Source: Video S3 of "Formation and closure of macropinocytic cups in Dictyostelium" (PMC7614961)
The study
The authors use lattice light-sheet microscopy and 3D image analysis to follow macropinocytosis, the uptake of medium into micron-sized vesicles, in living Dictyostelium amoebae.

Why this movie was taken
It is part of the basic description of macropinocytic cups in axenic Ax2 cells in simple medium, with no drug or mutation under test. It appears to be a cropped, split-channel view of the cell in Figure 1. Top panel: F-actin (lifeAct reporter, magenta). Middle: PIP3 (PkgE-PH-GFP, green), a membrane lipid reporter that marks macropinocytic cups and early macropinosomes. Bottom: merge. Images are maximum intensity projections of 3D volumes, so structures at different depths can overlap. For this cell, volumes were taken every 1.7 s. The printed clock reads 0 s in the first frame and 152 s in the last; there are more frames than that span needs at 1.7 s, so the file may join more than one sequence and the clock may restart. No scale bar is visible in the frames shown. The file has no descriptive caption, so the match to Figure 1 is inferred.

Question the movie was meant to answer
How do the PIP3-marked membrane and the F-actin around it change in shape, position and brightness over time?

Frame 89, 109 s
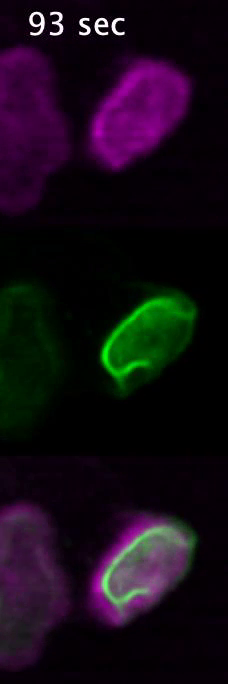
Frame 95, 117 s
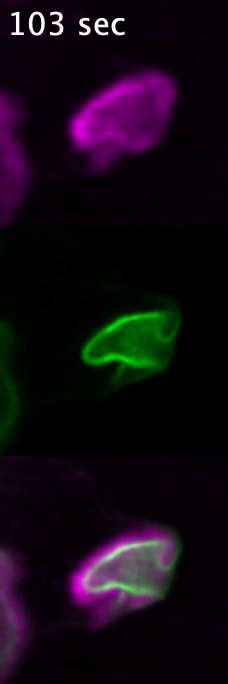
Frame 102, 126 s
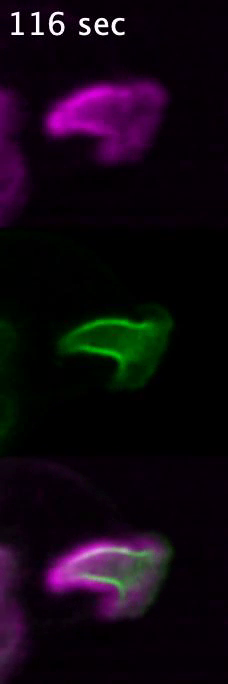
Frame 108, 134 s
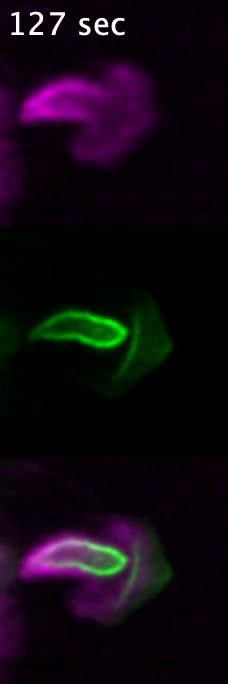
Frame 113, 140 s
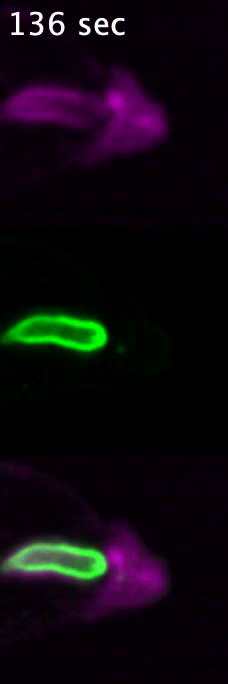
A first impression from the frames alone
PIP3 falls where F-actin rises at the pocket's blind end, then recovers as the actin cap fades. At about 98 s on the clock PkgE-PH-GFP is bright all round the blind end. By 109-121 s lifeAct has built a strong cap there and PIP3 at the same end is the weakest of the whole outline, while the mouthward walls stay bright. After sealing, the cap dims and the tapered part brightens in PIP3 (127-136 s). If PIP3 simply drove actin assembly, the two should rise together. The cap could be driven by another input (active Ras or Rac, or curvature), dense actin could bring in a PIP3 phosphatase or exclude the reporter, or membrane could flow out of the tip. A narrowing tip tilting out of the optical plane could also dim a thin membrane line more than a thick actin layer.

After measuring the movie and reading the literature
One closing cup loses PIP3 at its base
In one closing drinking cup of one amoeba, the signalling lipid PIP3 faded about threefold at the deepest end while actin there stayed strong; four or five other cups with strong actin at the same end showed no loss this large, so this is a single case of unknown cause.

The decisive tests, a neutral membrane marker and area-corrected intensity in the raw volumes, could not be run. What follows rests on one cup among six measured.

Macropinocytic cups in Dictyostelium form around a PIP3 patch that is on average richest at the cup's base, with an actin scaffold beneath. In this late cup the base does the reverse. I traced the outline in each frame and measured both reporters from the blind tip to the walls.

At frame 91 the tip is the brightest PIP3 region, twice the wall. By frame 97 it is about half the wall, and by frame 100, 0.40. The tip falls from 232 to 72 while the wall rises from 118 to 180. Tip actin rises from 163 to 222, then holds near 190. PIP3 and actin along the outline go from matched (+0.8) to opposed (down to -0.74). Just before, however, the two rose together at the tip, and the actin rise soon included the walls, so it is a broad scaffold more than a sharp cap. Bleaching or rescaling cannot move tip and wall in opposite directions. Narrowing can dim a tip, but a simulated uniform pocket loses at most about a quarter. The simulation is simple, so geometry remains a serious rival.

The claimed recovery fails. The tip brightens after sealing, but so does the whole vesicle, and tip/wall stays near 0.5. Uncropped in Video S2, it stays at 0.30-0.52 after the actin has left and evens out only as the vesicle dims.

The proposed antagonism is not general. About 30 frames earlier the same domain made a pocket with tip actin 1.4-1.6 times the wall and PIP3 at 1.0-1.2. In Video S7, a complex cup and a lip-closing cup with strong tip actin kept PIP3 at 0.78-1.02. None of five comparison cups shows a comparable fall; one of the five is weakly measured. A mild inverse trend does appear in S7's lip cup (1.03 to 0.78), within the range that taper alone could give.

The paper reports the scaffold and F-actin strengthening about 20 s before closure. Its averages show PIP3 and actin declining together at the deepest part near closure. It says this cup closed at the lip and extinguished its domain. A review places formins at the base, an ordinary source of actin there.

My best reading, about 40%, is an ageing domain fading first at its deepest point. The fall is seen; its cause is untested. I found no printed report of the inversion, but the search was narrow. This is a lead from a single cup.

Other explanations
1. Projection and resolution as the cup tapers, about 27% as main cause and very likely a contributor. For: the bright tip of frames 88-93 may be a broad wall tall in depth, while the later tip is narrow (chord across points 24 px either side of the tip: 43 px at frame 88, 25 px at 105). Against: simulated uniform tapering pockets give tip/wall 0.74-0.98 for axial blur 0.5-1.4 um, not 0.4. That model is a round tube with assumed blur and does not model the deconvolved data, a ribbon-like wall or the tall early base. S2's xz projection gives similar ratios (0.32-0.43), but a maximum projection of the same voxels is not an independent check.
2. Membrane drawn away or stretched, about 13%. For: the cup elongates and the paper argues for tension. Against: nothing direct; no neutral marker.
3. Dense actin excludes the reporter or brings a phosphatase, about 12%. For: negative tip time and outline correlations here; a weaker inverse trend elsewhere: in S7's lip cup PIP3 tip/wall goes 1.03 to 0.78 as actin goes to 2.0 (frames 7-16), S7's base cup has 0.76-0.81 with actin 1.39-1.58 (frames 32-33), and S3 frame 53 has 0.83 with actin 1.41. These values fall within what taper alone gave in the simulation. Against: the same domain's earlier pocket has actin 1.43-1.57 with PIP3 1.01-1.21 (S3 62-65); S7's complex cup has actin 1.19-1.45 with PIP3 0.84-1.02 (frames 56-62); here and in the complex cup (frame 64: PIP3 0.64, actin 0.61), relative PIP3 does not rise when actin leaves.
4. Bleaching, display scaling or splice, about 3%: wall and tip move in opposite directions in the same frames, and S2 agrees.
5. About 5% for other causes. What drives actin at the blind end (formin, Ras, Rac) is a separate question and untestable with these two reporters.

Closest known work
Nearest: PMC7614961 (source, opened). Same: this cell and the deep-cup actin scaffold strengthening before closure. Different: average PIP3 is highest at the base, and near closure PIP3 and actin decline together. Left as new: one cup whose base becomes its lowest-PIP3 part while actin is still high.
PMC7616836 (review, opened in excerpt): scaffold to the base with formins towards the base, PIP3 highest at the middle/bottom; offers an ordinary route to base actin; no base PIP3 loss in the passages read. 
PMC5154761 (opened in excerpt): coincident PIP3, Ras and Rac patches with a peripheral Scar ring; cites ForG at the cup base; no base loss in the passages read. 
Abstract openings only, not opened: PMC2851664 (actin waves like phagocytic cups), PMC8479871 and PMC11079865 (curvature guides or pins PIP3 waves), checks.

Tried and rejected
Strong general actin-PIP3 antagonism at the blind end: not supported (0 of 5 other cups with a comparable fall), though a mild inverse trend exists and is listed under rivals. Tip-specific recovery: rejected. Taper as the whole cause: simulation falls short, kept as a contributor. Third base closure: contradicted by the Figure 1C legend. Automatic tip picks at S7 30-31 and 34-38 and S3 66-68 were wrong points or affected by overlay text masking, and are not used; S7 32-33 lie near overlay text and are weak. S7 complex cup before its actin rise had PIP3 0.69-0.84 with actin 0.70-0.94 (frames 52-54), i.e. a low ratio without an actin cap. First script failed on a missing module.

